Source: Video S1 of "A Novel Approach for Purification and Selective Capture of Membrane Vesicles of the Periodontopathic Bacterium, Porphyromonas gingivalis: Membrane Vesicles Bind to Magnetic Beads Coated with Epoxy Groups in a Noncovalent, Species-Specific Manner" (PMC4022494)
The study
P. gingivalis is a bacterium linked to periodontal (gum) disease. It releases small spherical membrane vesicles (MVs) that carry virulence factors. The authors work on a magnetic-bead method for purifying these MVs, and test the structure and biological activity of the purified material.

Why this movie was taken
To watch live human cells exposed to the bead-purified MVs. The cells are Ca9-22, an oral squamous cell carcinoma line, grown to confluence on a poly-L-lysine-coated glass-bottom dish. The medium was replaced with Eagle's balanced salt solution containing purified MVs at 20 µg/ml protein. A companion movie (Video S2) shows cells without MVs as the control. Single panel, greyscale phase contrast, 40x objective; no fluorescent marker, and no label or clock in the frames shown. One frame every 30 s for 30 min, starting immediately after MVs were added (60 frames; playback 300 times real speed). Image width 170 µm (512 pixels, about 0.33 µm per pixel).

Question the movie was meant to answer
Do the shape, position or contacts of the cells change after purified MVs are added, and if so, how and when?

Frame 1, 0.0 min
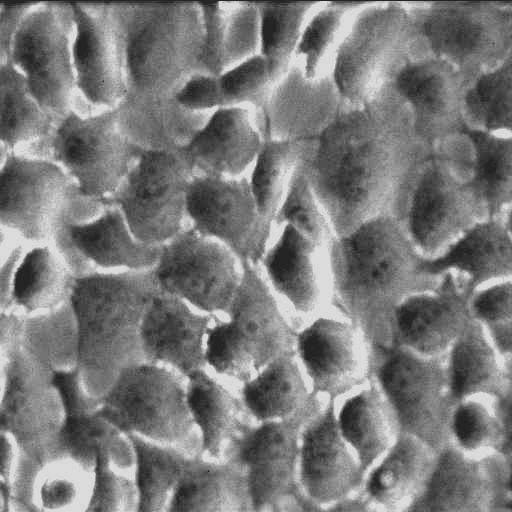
Ca9-22 cells, an epithelial line from an oral carcinoma, form a confluent sheet here, held together by cell-cell adhesions and to the dish by integrins and the poly-L-lysine coating. In epithelia generally, calcium-dependent E-cadherin junctions coupled to actin balance the cells' own contractile tension, and substrate adhesion keeps them spread. The P. gingivalis vesicles just added are too small to resolve. In other work they carry gingipains, proteases that cut after arginine or lysine and can degrade cadherins, integrins and matrix, and they can also enter epithelial cells. The movie therefore probes whether adhesion survives. Retraction and rounding would be consistent with its loss, although contractility or toxicity could produce the same shapes.

At this starting point the sheet is largely intact but uneven. Many cells are broad, polygonal and thin enough to show nucleoli, with neighbours closely apposed. Others are compact and thicker, edged by strong phase halos, notably around the central pair, where the halo makes it hard to tell a real gap from a steep cell margin. One isolated, very refractile round cell may be mitotic or poorly attached. Because exposure has only begun, this variation is probably the culture's baseline, against which later change must be judged.

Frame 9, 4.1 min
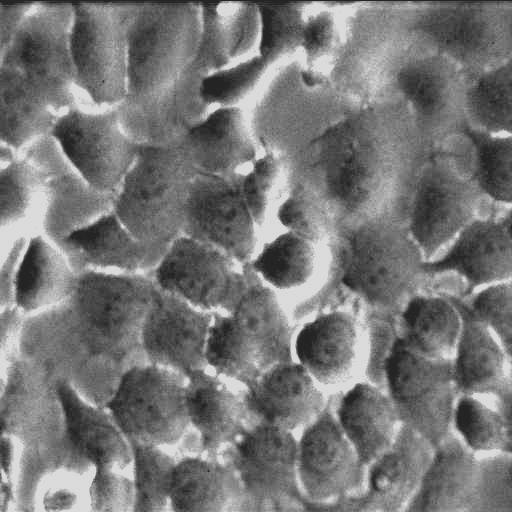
Within four minutes of exposure, the sheet begins losing its spread shape, cell by cell. The already compact central pair goes furthest: the upper cell pulls in its tapered lower end and becomes nearly round, while its lower neighbour rounds up with a halo on almost all sides. Their outlines change modestly until about 2.5 min, then clearly by 3.6 min. A slender cell beside them shortens too, and cells near the upper and left margins draw back, leaving pale areas that could be bare dish or very thin lamellae. At the top, a small dark cell beside a large flat one puts out round, bleb-like protrusions from about 2 min, so its cortex is under stress almost from the start.

Cells withdrawing toward their own bodies suggest that actomyosin tension is now exceeding weakened adhesion. The medium change alone is an unlikely cause, because the cells without vesicles in Video S2 stay spread over the same minutes. The speed resembles trypsin detachment and fits surface cleavage by vesicle gingipains, though this is a guess and increased contractility could contribute. Many broad cells stay flat with visible nucleoli, so the response is patchy, perhaps because cells differ in starting adhesion or tension.

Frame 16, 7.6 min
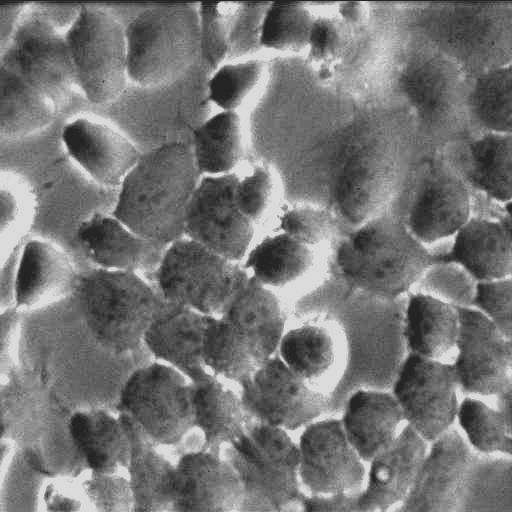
The sheet is now coming apart into separate cells and small clusters, as more cells pull in their margins and neighbours part. The lower cell of the central pair shows the tension involved. From about 5 min it is drawn into a teardrop, held by a thin tether reaching toward the neighbour on its right, with a ruffled veil of thin cytoplasm along its upper side. Tether and veil last until 7.1 min and are gone by 7.6 min, when the cell has recoiled into a smaller, rounder body with a few short fibres on its upper side. A slow stretch followed by release within 30 s suggests a last adhesion failing under actomyosin tension, though the frames cannot show whether it held to the neighbour or the dish.

The smooth, cell-free look of the widening gaps favours bare dish over thin lamellae. Toward the left, one cell draws into a compact oval and a slender cell pulls in its pointed end. Many cells still touch in groups, so loss of spreading is outpacing complete loss of cell-cell contact, consistent with gingipain cleavage of substrate adhesions but not proof of it.

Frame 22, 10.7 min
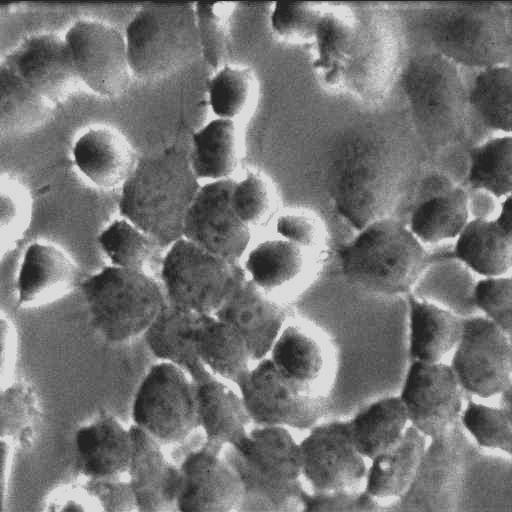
Loss of spreading now outruns loss of cell-cell contact more clearly: the sheet is retracting into separate clusters rather than dissolving into single cells. The upper-left group draws back its shared margin while its cells stay side by side, and the central cells also hold together as bare dish widens around them. Residual junctions therefore seem to carry actomyosin tension across each group as its grip on the dish weakens. Gingipain cleavage of integrins or matrix could do this, but so could increased pulling: in endothelial cells these vesicles build Rho-kinase-dependent stress fibres (PMC11970716).

Some contacts do fail. The upper cell of the central chain loses its link toward the cells above by about 8.1 min, then rounds over the next minute, still touching the cell below. The oval cell to the left becomes nearly spherical more gradually, and a flat cell at the lower-left margin shrinks to a ragged remnant. Fine strands left beside some retreating cells are probably retraction fibres, marking lingering adhesion points; a finer fringe of the same kind edges the cells on the central cluster's left flank. Several upper-right cells remain broad, so sensitivity still varies.

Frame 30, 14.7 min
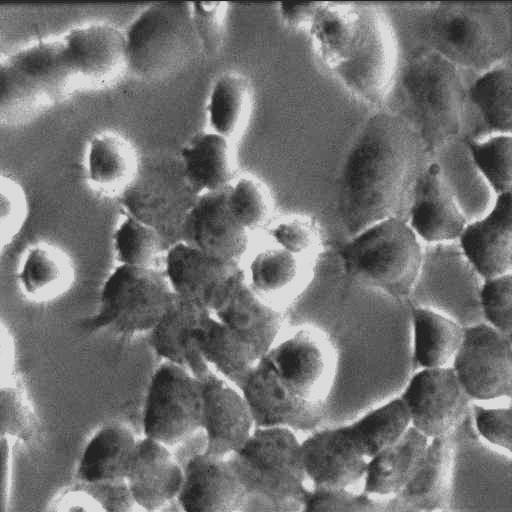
Retraction now reaches the cells that had resisted longest, so their earlier stability looks like delay rather than immunity. The large flat cell toward the upper right draws its diffuse margin into a compact oval, most clearly after about 12.7 min, and the broad cell at the top pulls into a tapered body, next to the small dark cell that is still blebbing. Between neighbours on the right, a thin strip separating a small opening from a pale area beside it gives way between 11.7 and 12.2 min, and the two become one gap roughly 25 µm long, so cell-cell contact is failing there too.

Elsewhere junctions still hold: the upper-left group becomes a smooth-edged band, and cells bordering the large central gap form a continuous arc, probably because shared actomyosin tension is straightening their free edges. One cell on the left flank of the central cluster, finely fringed since about 8 min, bristles with darker spikes from 11.2 min and by about 13 min pulls against a tapered, fibre-tipped tail, so its substrate release is incomplete. Small protrusions on the lower cell of the upper chain may be blebs, consistent with cortical contraction but not by themselves evidence of death.

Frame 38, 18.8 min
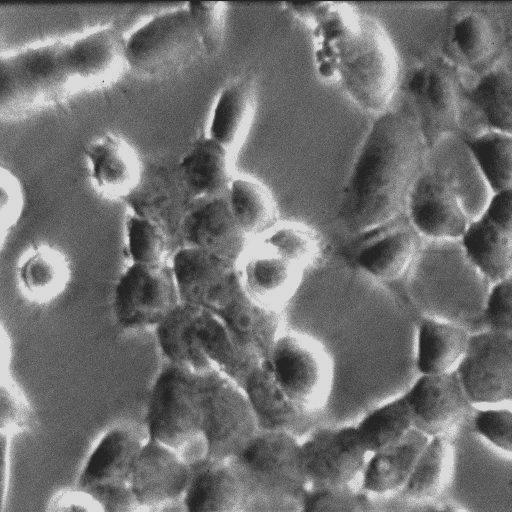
The sheet's retraction is slowing, and cells that have lost most of their spread area shed more footholds and remodel their surfaces. The bristling cell on the central cluster's left flank shortens its fibre-tipped tail until about 16.8-17.3 min, then has a compact, nearly smooth margin, supporting the idea that the tail marked lingering substrate adhesions; faint fibres still beside it suggest that some remain. It stays joined to the cluster, so its contacts with neighbours still outlast its grip on the dish.

To the right of the central gap, a cell narrows and develops parallel ridges converging on its left tip, beginning at about 15.8 min and sharp by 16.8 min, probably actin bundles or membrane folds under tension against a remaining anchor.

The small dark cell at the top, pressed against the large compacting one, goes on blebbing as it has since about 2 min, with single blebs now reaching roughly 5 µm across at 18.3 min. Smaller ones edge the small left-flank cell from 15.3 min onward. Blebs fit high cortical pressure or weakened membrane-cortex attachment; injury is possible, but nothing here demonstrates death. Upper-right cells also keep compacting, extending the delayed response.

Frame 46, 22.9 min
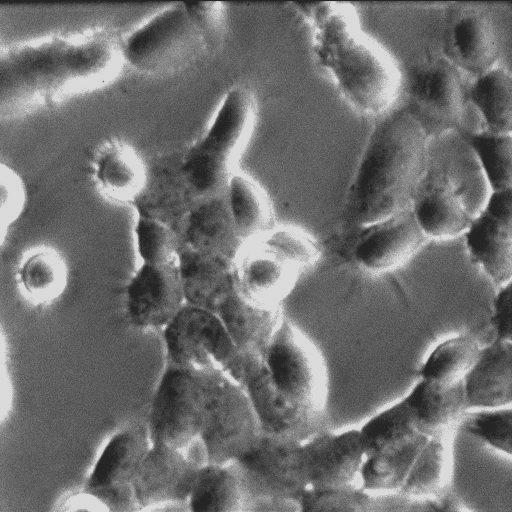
The sheet keeps retracting, now by abrupt local failures as well as slow shortening. Right of the central gap, a thin cellular bridge between the ridged cell and the angular cell below it fades by about 19.3 min. Within the next 30 s, by 19.8 min, the angular cell has lost its stretched corners and rounded into an oval, and the two cell-free spaces it divided have merged. It changes little afterward, consistent with actomyosin tension discharging once a stretched contact gives way; gingipain cleavage or rising tension could have broken it. Fine fibres persist below the ridged cell, so some substrate anchors probably survive.

On the left flank, the lower cell bristles again with probable retraction fibres from about 19.3-19.8 min, most clearly by 21.4 min, while its cluster's edge draws inward, still joined. At the top, blebs on the small dark cell swell and shrink between frames; they are clear at 21.9 min, faint only at 22.9 min. A cell at the gap's right edge also puts out a bleb at 20.8 min. Blebs are thought to retract as an actin cortex re-forms inside them (PMC4632591), so this continual turnover favours a stressed but working cortex over lysis, without proving that the cells will survive.

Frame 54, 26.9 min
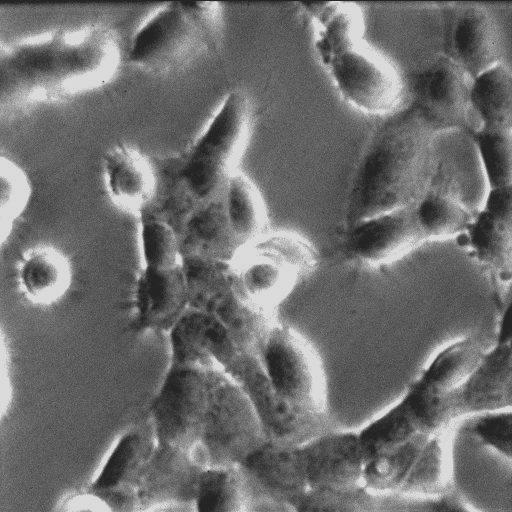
The clusters keep tightening, but bare dish now spreads much more slowly, as lingering anchors give way gradually. The small round cell on the central cluster's upper left, the one that rounded up from an oval around 11-12 min, is drawn 4-5 µm toward its neighbours, trailing probable retraction fibres on its free side. The bristling lower flank cell also moves inward. Both stay attached to the cluster, so surviving junctions probably transmit actomyosin tension while remaining substrate sites resist. Right of the large gap, the main fibre below the retracting oval cell shortens from about 12 µm at 23.9 min to a stub by 26.9 min. Its far end moves in toward the cell, as expected if its anchor on the dish has released, and the cell and its neighbour come to share a smoother free edge.

Some contacts still weaken: the upper-left band appears to part from the cell beside it, most clearly from about 26.4 min.

At the top, the small blebbing cell and the large oval one beside it become more sharply outlined as two joined bodies, with blebs still turning over on the small one. Blebs along the right-hand cells, seen intermittently since 20.8 min, grow larger by 26.4-26.9 min. Cortical stress therefore continues, and injury remains possible, but no lysis is evident.

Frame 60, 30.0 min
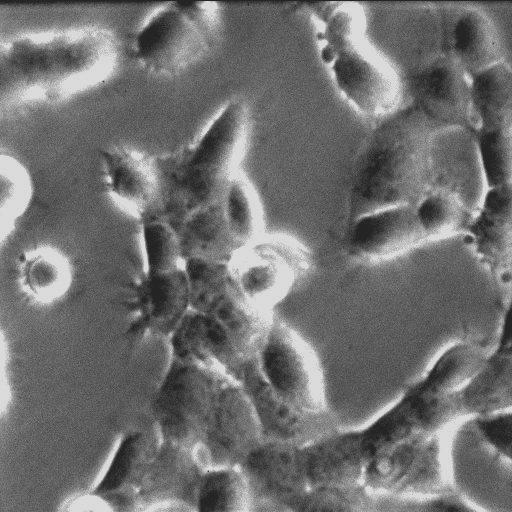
The sheet ends the half hour as contracted clusters that are still mechanically active, with change now slow and local. The small cell at the central cluster's upper left loses its round outline and much of its halo, mainly after 28.5 min, and becomes a lower, drawn-out body between its fibre-fringed free side and its neighbours. It is probably being stretched between surviving junctions and remaining dish anchors, or starting to spread again, so rounding is not a one-way endpoint. The lower flank cell's fibres coarsen into spikes, consistent with membrane gathering along retained attachments.

Right of the large gap, the last fibre stub below the oval cell disappears and the edge it shares with its neighbour straightens further. The upper-left band and the cell beside it end with a narrow gap between them, crossed by only thin strands. Blebs on the small cell at the top and on the right-hand cells keep changing size and number. This turnover fits a working cortex under stress, and no lysis is evident. Overall, substrate spreading failed before many cell-cell contacts, as gingipain cleavage could explain. Cells without vesicles in Video S2 keep their sheet for the full 30 min, so the retraction follows from the vesicle preparation rather than from the salt solution or imaging, although each condition is a single field.

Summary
Ca9-22 cells stay spread while adhesion to the dish and to neighbours balances their own actomyosin tension. Over this half hour that balance shifts toward contraction. The sheet is largely confluent at 0 min. One small cell blebs from about 2 min, the compact central cells clearly round by 3.6 min, and by 7.6 min cells across the field have drawn in their margins, exposing probable bare dish. A stretched cell recoils at 7.1-7.6 min as its last tether fails. By 14.7 min the sheet has become clusters and a few single round cells, and broad cells toward the upper right, stable at first, are compacting too. Cell-free area keeps growing, from a few percent of the field to about 30%, and levels off mainly after about 23 min. Another stretched cell recoils abruptly at 19.3-19.8 min, and retraction fibres and fluctuating blebs persist. At 30 min many cells still adhere to each other and none has visibly lysed. Gingipains carried by the vesicles could weaken adhesion this way: purified gingipains round and detach gingival keratinocytes that remain viable, and most of their surface substrates are adhesion molecules (PMC7198712). The vesicles might also raise contractility, since in endothelial cells they induce Rho-kinase-dependent stress fibres (PMC11970716). The movie shows only the mechanical outcome.

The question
Yes: shape, position and contacts all change. Cells lose spread area and become compact, round or elongated, and they are drawn toward cluster centres. Some neighbours separate while many stay joined. Change is clear by 3.6 min, widespread by 7.6 min, extensive by 14.7 min, and slower but continuing to 30 min; comparing the 0, 7.6 and 14.7 min frames shows most of it. In Video S2, without vesicles, cells move and reshape but the sheet stays closed: smooth, open-looking area stays at 6% or less with no upward trend. The medium change and imaging alone therefore do not cause the retraction, and the vesicle preparation does so far as one field of each can show. The movie cannot identify the molecule responsible, or separate loss of adhesion from added contraction.

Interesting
1. Cells lose spreading before many of their mutual contacts, leaving cohesive clusters (14.7-30 min). Substrate adhesions may be more exposed or more sensitive than junctions. The order is fairly certain, the reason is not. Test: image labelled integrin and E-cadherin live, with gingipain inhibitors, gingipain-null vesicles or a Rho-kinase inhibitor.

2. Upper-right cells stay broad past 10 min and compact mainly after about 12.7 min, whereas the central cells round by 3.6 min. Starting adhesion, tension or local vesicle dose may set the delay. The timing difference is clear, its cause a guess. Test: track labelled vesicles alongside traction forces, and vary the dose.

3. The small cell at the top blebs from about 2 min to 30 min, its blebs swelling and shrinking between frames, and other cells join in later (from 15.3 min on the left flank, 20.8 min on the right). This suggests a stressed but working cortex rather than lysis; moderate confidence. Test: add blebbistatin, use a membrane-impermeant dye, and wash out the vesicles to see whether cells respread.

